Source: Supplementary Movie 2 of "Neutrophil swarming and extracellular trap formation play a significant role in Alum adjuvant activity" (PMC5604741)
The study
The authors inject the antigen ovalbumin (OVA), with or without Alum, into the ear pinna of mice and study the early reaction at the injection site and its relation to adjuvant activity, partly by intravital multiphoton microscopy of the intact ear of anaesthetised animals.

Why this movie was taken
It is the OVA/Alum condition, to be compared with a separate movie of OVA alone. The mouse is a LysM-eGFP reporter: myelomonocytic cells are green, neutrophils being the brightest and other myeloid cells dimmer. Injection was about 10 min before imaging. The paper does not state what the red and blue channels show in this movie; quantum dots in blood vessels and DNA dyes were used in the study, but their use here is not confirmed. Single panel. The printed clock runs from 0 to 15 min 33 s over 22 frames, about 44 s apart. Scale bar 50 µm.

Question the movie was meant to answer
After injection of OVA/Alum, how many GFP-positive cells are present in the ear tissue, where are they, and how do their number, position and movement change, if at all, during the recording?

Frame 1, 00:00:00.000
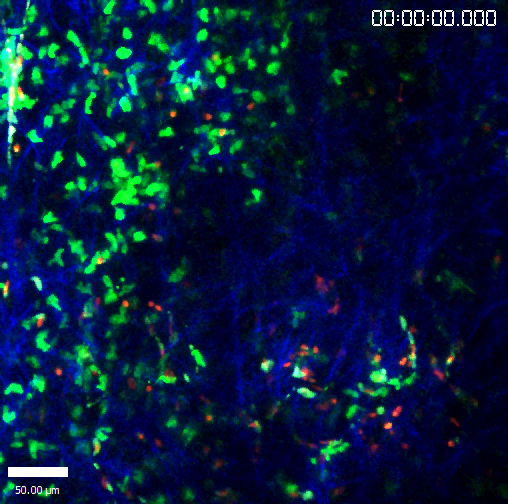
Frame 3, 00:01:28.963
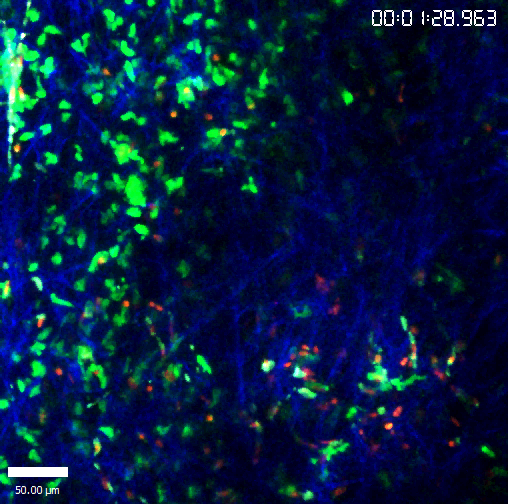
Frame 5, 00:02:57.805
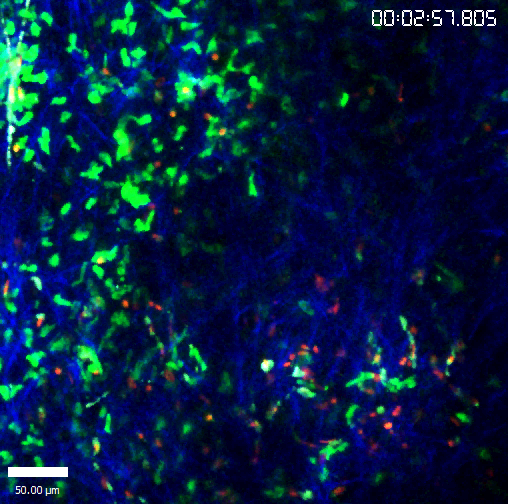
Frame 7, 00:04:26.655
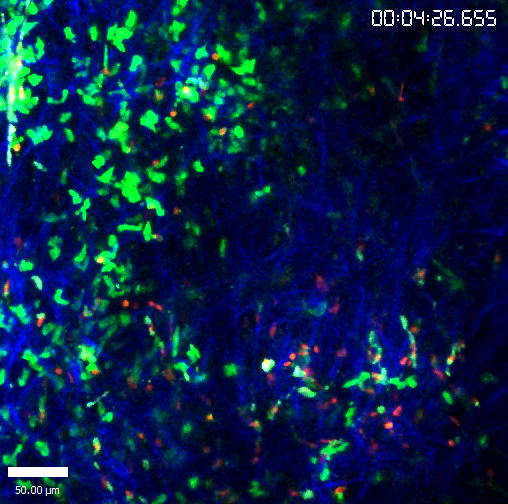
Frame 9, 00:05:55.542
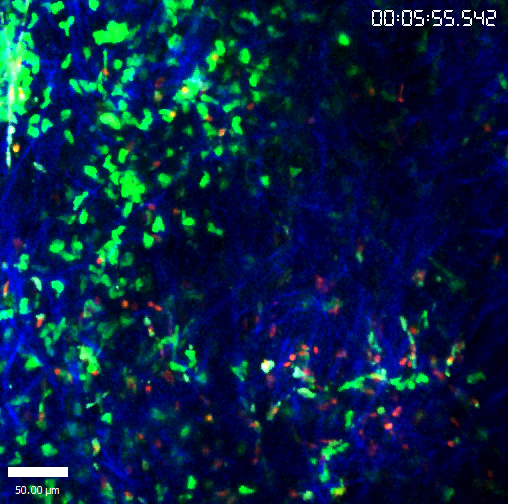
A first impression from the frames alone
An early dense clump dissolves while two neighbouring sites consolidate. Seen: the densest free-standing clump in frame 1 splits, compacts, loosens and spreads several times, then breaks into a ring and a file (frames 18-22). The rosette and red-body cluster become solid over the same period. Initial density therefore did not predict persistence. Inference: sites may compete for mobile cells, or the clump may have lost its own cue through clearance, desensitisation or macrophage cloaking. No transfer of cells between sites has been traced.

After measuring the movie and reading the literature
One loose neutrophil clump disperses while others grow
In one recording of a mouse ear injected with the vaccine additive Alum, one early knot of immune cells loosened, re-formed and finally scattered while three nearby knots grew; why it scattered is not known, and nothing measured shows that its cells fed the growing knots.

Soon after OVA/Alum injection the left part of the ear field is crowded with bright GFP-positive cells, mostly neutrophils by the paper's cytometry. The first reader picked one knot that begins as the densest free-standing clump and later breaks up while two neighbours consolidate.

That holds, for one clump in one movie. Of four long-lasting dense sites, three grew and this one dissolved. The field does not drift. The clump's solid core falls from 439 to 138 µm², recovers to 409 at frame 16 and is absent in frames 18-22, when it has become an arc and a file of separate cells. Its covered area falls by a third, though with large fluctuations. The rosette more than triples and the red-body cluster doubles. Cells remaining in place are still bright and sharp, so focus loss is not the main reason.

The claim that early density did not predict persistence is too wide. Across the crowd it did, moderately, and the densest early site stayed densest.

Competition for cells is not supported, but tracing, its decisive test, was too weak. None of 23-24 tracked arrivals came from the clump, yet only three or four departures could be traced at all. Better evidence is timing and budget: the two sites had made 67-84% of their growth by frames 15-17, when the clump had made only 13-33% of its loss, and that loss is about one seventh of the gain at three sites. Share changes show no significant opposition, though two of three have the expected sign.

Why the clump failed is untested. Unequal anchoring leads, weakly: two of three growing sites contain bright fixed foci and the clump does not, and the paper places Alum inside clusters. But the rosette grew without one. Red foci went with growth here (19 of 36) and not in Movie 4 (10 of 18, no better than elsewhere). Chance crowding is close behind: seven other cores lasted only two or three frames, and Movie 4's secondary clump loosens and re-forms beside a growing swarm without vanishing. Clearance, desensitisation and cloaking have no label here.

The paper reports swarms around Alum but, in the parts read, not their break-up. Transient clusters that dissipate and re-form, beside reports of persistent ones, are described in zebrafish wounds, and a review notes re-routing between clusters in infected mouse tissue. What remains new is the Alum setting alone.

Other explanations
1. Chance crowding in a dense motile crowd, about 30%. For: repeated loosening; 7 brief cores elsewhere in the movie and similar brief cores in Movie 4. Against: the clump core holds one place for 17 frames, far longer than the brief cores' 2-3.

2. Competition or transfer of cells to the growing sites, about 15%. The decisive test, tracing leavers through the break-up, largely failed: only 3-4 clump exits were traced, 0 of them to a growing site; 0 of 23-24 traced entries came from the clump zone; median track 3 frames. Published support for re-routing exists. Against: by frames 15-17 the rosette and red-body site had made 67-84% of their growth but the clump only 13-33% of its loss, over 3 thresholds and 3 radii; the clump lost about 270 µm², the three sites gained about 1800; green outside the growing sites also rose. Frame-to-frame changes in share give r=-0.26 (rosette), +0.40 (red), -0.31 (left), all p>0.07: two of the three have the sign competition predicts but none is significant. By eye the authors' late track segments show no stream from clump to sites.

3. Clearance, desensitisation or macrophage cloaking of the clump's cue, about 10%. Untestable here: no label for any of them.

4. Depth, drift or bleaching artefact, about 5%. Drift excluded; depth only argued against.

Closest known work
Nearest: PMC8298094 (Isles 2021, opened), zebrafish tail wound. Short-lived clusters form, dissipate and re-form in 14% of larvae; persistent growing swarms in 50%. Same: both fates, repeated loosening and re-forming. Differs: fate counted per larva, fish, wound, hour scale.

PMC9038224 (review, opened): neutrophils leaving clusters and re-routing to others is often observed under transient swarming in infected mouse tissue (citing Chtanova 2008 and Kienle 2021, neither opened); describes desensitisation. Differs: infection; re-routing was not shown here.

PMC7372224 (Poplimont 2020, opened): sustained calcium signals in clustering neutrophils at a wound; passages read do not treat competing clusters.

PMC8648768 (listing only): commentary citing self-limited swarming and macrophage cloaking.

PMC5604741 (source, opened): swarms around Alum, no dissolution described.

Left as new: only the setting, one clump dissolving beside 3 growing ones at an Alum injection site, in one recording.

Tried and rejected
Competition was tested by timing, area budget and share correlation and not supported. Tracking was too fragmentary to settle transfer: clump exits 3-4, control-zone exits 0-2 each. Automatic extraction of the authors' spots and tracks from Movie 3 failed because the markers change look after the first time point; its counts are not used, only the picture. Foci as a predictor of growth: positive in the main movie, absent in Movie 4. Pure focus loss is unlikely, but depth cannot be measured in a projection.

